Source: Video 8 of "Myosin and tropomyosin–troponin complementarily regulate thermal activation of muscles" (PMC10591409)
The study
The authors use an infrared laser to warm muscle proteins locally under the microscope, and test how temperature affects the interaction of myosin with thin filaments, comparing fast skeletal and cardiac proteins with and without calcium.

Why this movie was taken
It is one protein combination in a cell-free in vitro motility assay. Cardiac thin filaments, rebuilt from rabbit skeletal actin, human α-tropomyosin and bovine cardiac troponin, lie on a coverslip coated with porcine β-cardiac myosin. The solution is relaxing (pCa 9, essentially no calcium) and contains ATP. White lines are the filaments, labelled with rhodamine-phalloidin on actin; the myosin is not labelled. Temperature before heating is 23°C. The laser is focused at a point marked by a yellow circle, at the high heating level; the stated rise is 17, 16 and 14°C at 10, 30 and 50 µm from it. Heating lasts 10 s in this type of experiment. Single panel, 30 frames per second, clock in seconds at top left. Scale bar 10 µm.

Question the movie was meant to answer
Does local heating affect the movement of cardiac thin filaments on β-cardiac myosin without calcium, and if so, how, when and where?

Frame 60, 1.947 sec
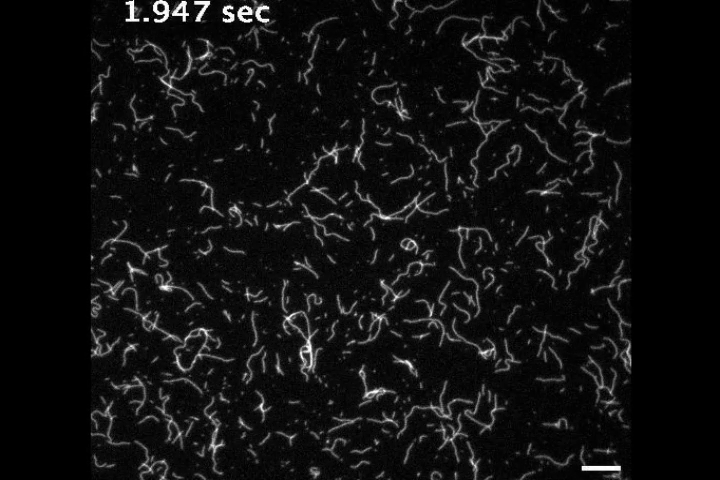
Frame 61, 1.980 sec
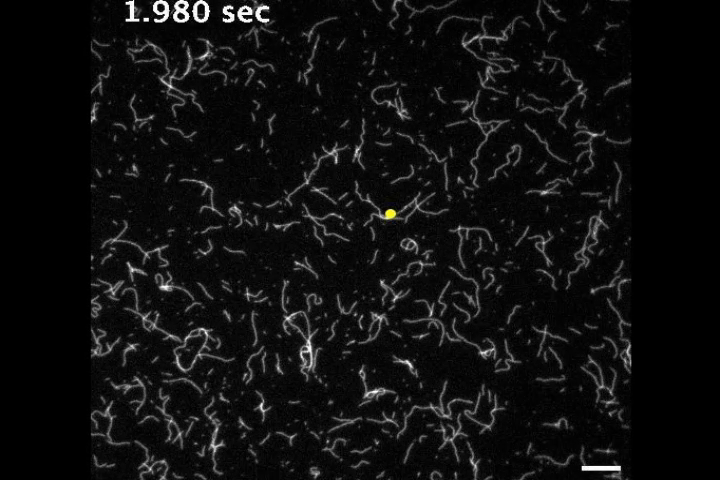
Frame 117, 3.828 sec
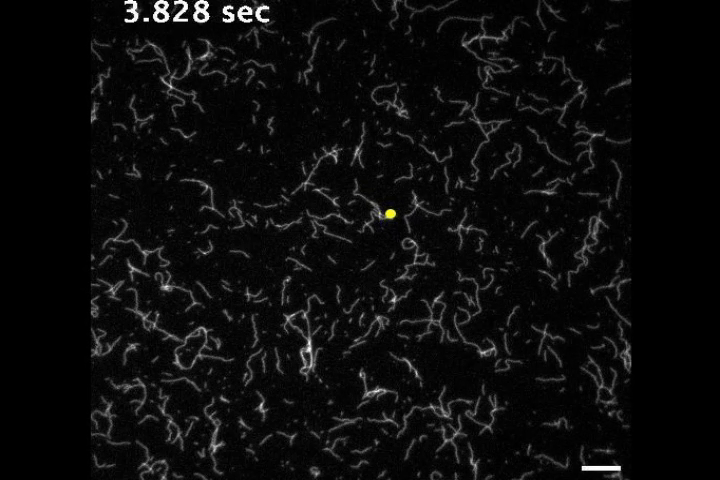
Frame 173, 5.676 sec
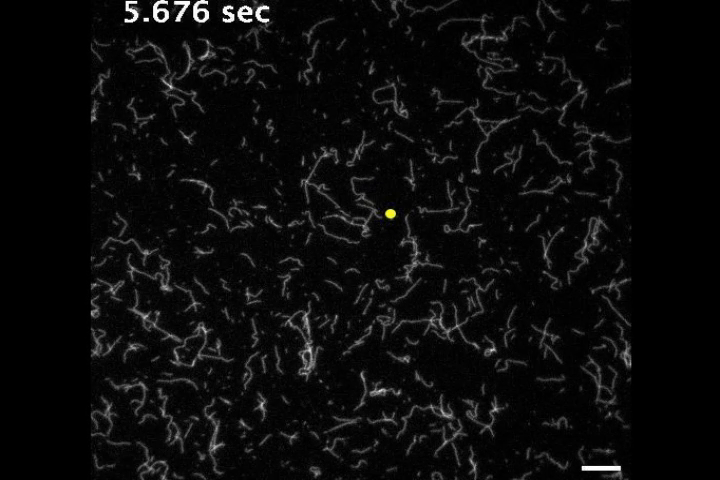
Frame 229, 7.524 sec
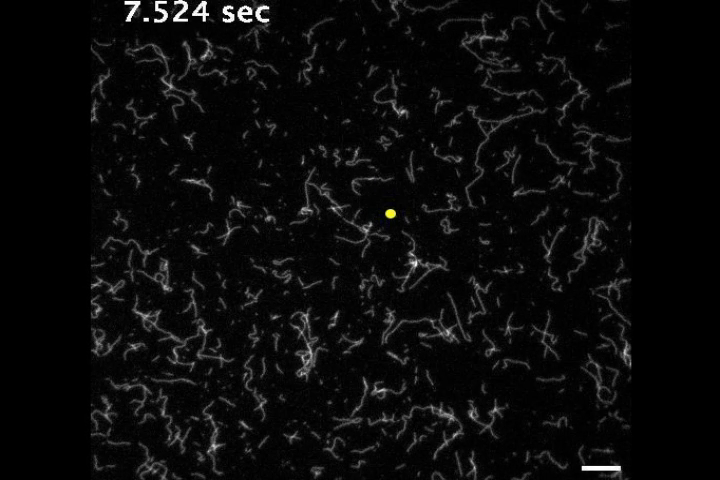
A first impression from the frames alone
Filaments at the same distance start at very different times, some abruptly after 2-3 s of standing still. Seen: among similar filaments at similar distances, some move within about a second, some wait 2-3 s and then run at about 2 µm/s, and some hardly move. The heat dimming has mostly levelled off before the late starts. Inference: whole filaments may switch stochastically between off and on, so waiting time reports a cooperative opening rate. Alternatively, a late start may be the release of one damaged head or crosslink. The two predict different dependence on filament length: longer filaments have more places for opening to nucleate, but also more possible anchors.

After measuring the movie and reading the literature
Equally heated muscle filaments start at scattered times
In one movie of heart muscle filaments heated without calcium on heart myosin, 8 of 15 similarly warm filaments began to slide within a second while 6 waited about 2 to 3 seconds and then ran off; the cause was not tested.

What was not tested comes first. The movie holds one heating of one field, with no removal of inactive heads, and no bare actin or high-calcium film on β-cardiac myosin. It can show when filaments start, not why.

The scatter is real. Thin filaments lay still at 23°C: position noise was about 0.05 µm and 0 of 200 moved before heating. Of 15 filaments 30-40 µm from the focus that started and could be followed, 8 left within 1 s, while 6 left at 1.9-3.1 s and all 6 then moved more than 0.7 µm in the next second. Strips of tracks 103 and 106 show straight, still filaments that start to slide without being hit. Three short ones did not move while followed for 7.6 s or more, but 9 others were lost within 3.2 s. Abrupt late starts are not general: 5 of 21 late starters at 40-60 µm. Heat dimming settles by about 0.7 s and the steps at switch-on and switch-off agree, so continued warming is unlikely.

Nearer, hotter filaments start sooner, but distance explains only 21% of the variation. Late starters later move like early ones, and about 61% of 62 movers pause again. In this movie longer filaments start sooner, which simple anchoring does not predict. That effect is unresolved in Video 7 and absent among movers alone. The start rate is not one constant: at 30-50 µm it falls to 0.06/s after 5 s, as a stuck minority would give, and some long filaments crumple around a holding point.

Late starts repeat in Video 7, the other β-cardiac movie (5 of 10 movers at 30-40 µm), though only 1 of those 5 is abrupt. On skeletal HMM starts are earlier at 20-50 µm, but some filaments near the focus stay put, and the assays differ in myosin fragment, coating and methylcellulose. Isoform is therefore not isolated.

I favour, as inference, a random first start in a partly activated stop-and-go regime (about 45%). Release of damaged heads (25%) and a true whole-filament switch (20%) remain open.

The paper plots the fraction that ever moved and speed after 1 s, not start times. Stop-and-go sliding caused by holding heads is known for bare actin (PMC5524339). What is left as new is the spread of first-start times after a temperature jump, from small numbers: a new case of a known kind.

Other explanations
1. Whole-filament cooperative off-on switch limited by the thin filament (about 20%). For: 6 of 6 late starters at 30-40 µm run at once; longer filaments earlier. Against: cardiac thin filaments start sooner on skeletal HMM, but that comparison is confounded by HMM at 30 µg/ml against full-length myosin at 200 µg/ml, methylcellulose only with cardiac myosin, 3 of 112 cardiac filaments already mobile at 23°C on skeletal myosin and stronger dimming in Video 6. Some long filaments move in parts.
2. Release of a damaged head or crosslink (about 25%). For: some long filaments crumple while part stays in place (chosen examples, not counted), a stuck minority, and no step to remove inactive heads described in the Methods read. Against: anchors alone predict longer filaments later, opposite in the main movie; 103 and 106 do not swivel.
3. Uneven myosin coating (not separable, part of the above). The authors allow for it. Neighbour similarity is weak: Moran I 0.136, p 0.07, 103 pairs within 8 µm.
4. Thermal lag, collision or tracking error (about 10%). Against: plateau, jitter, strips. For: heavy track loss; collisions were checked by eye in only a few filaments.

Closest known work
PMC5524339 (opened by keyword) is nearest: bare actin on skeletal HMM mixed with a strongly binding, non-motile mutant myosin pauses and runs. Same: stop-and-go caused there by holding heads. Differs: no regulatory proteins, no temperature jump, no first-start times. Left as new: the spread of first-start times of regulated filaments after a temperature jump on β-cardiac myosin.
PMC4633106 (opened, keywords gave no match; abstract): local coupling between myosins through tropomyosin; no heating or start times seen.
PMC4303648, PMC8476120 (abstracts only): cooperative activation by bound myosin; no sliding onset.
PMC7179743 (abstract only): review of thermal activation; no waiting times in the abstract.
Ishii 2019 was not found in the search and not read.

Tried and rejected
Continued warming: on- and off-step dimming agree, plateau by about 0.7 s. Late starters slower or stickier afterwards: no correlation in the main movie; Video 7 rho -0.29, p 0.25. Spatial patches: not significant. Simple length effect among movers only: null. Orientation jumps near 180 deg in tracks 25 and 105 are treated as angle-wrap errors. Exponential-plus-lag against Weibull is not a fair test, because the lag was set just below the first event, so I do not rely on it. For long filaments bending can shift the centroid; the length fits used filaments under 6 µm.

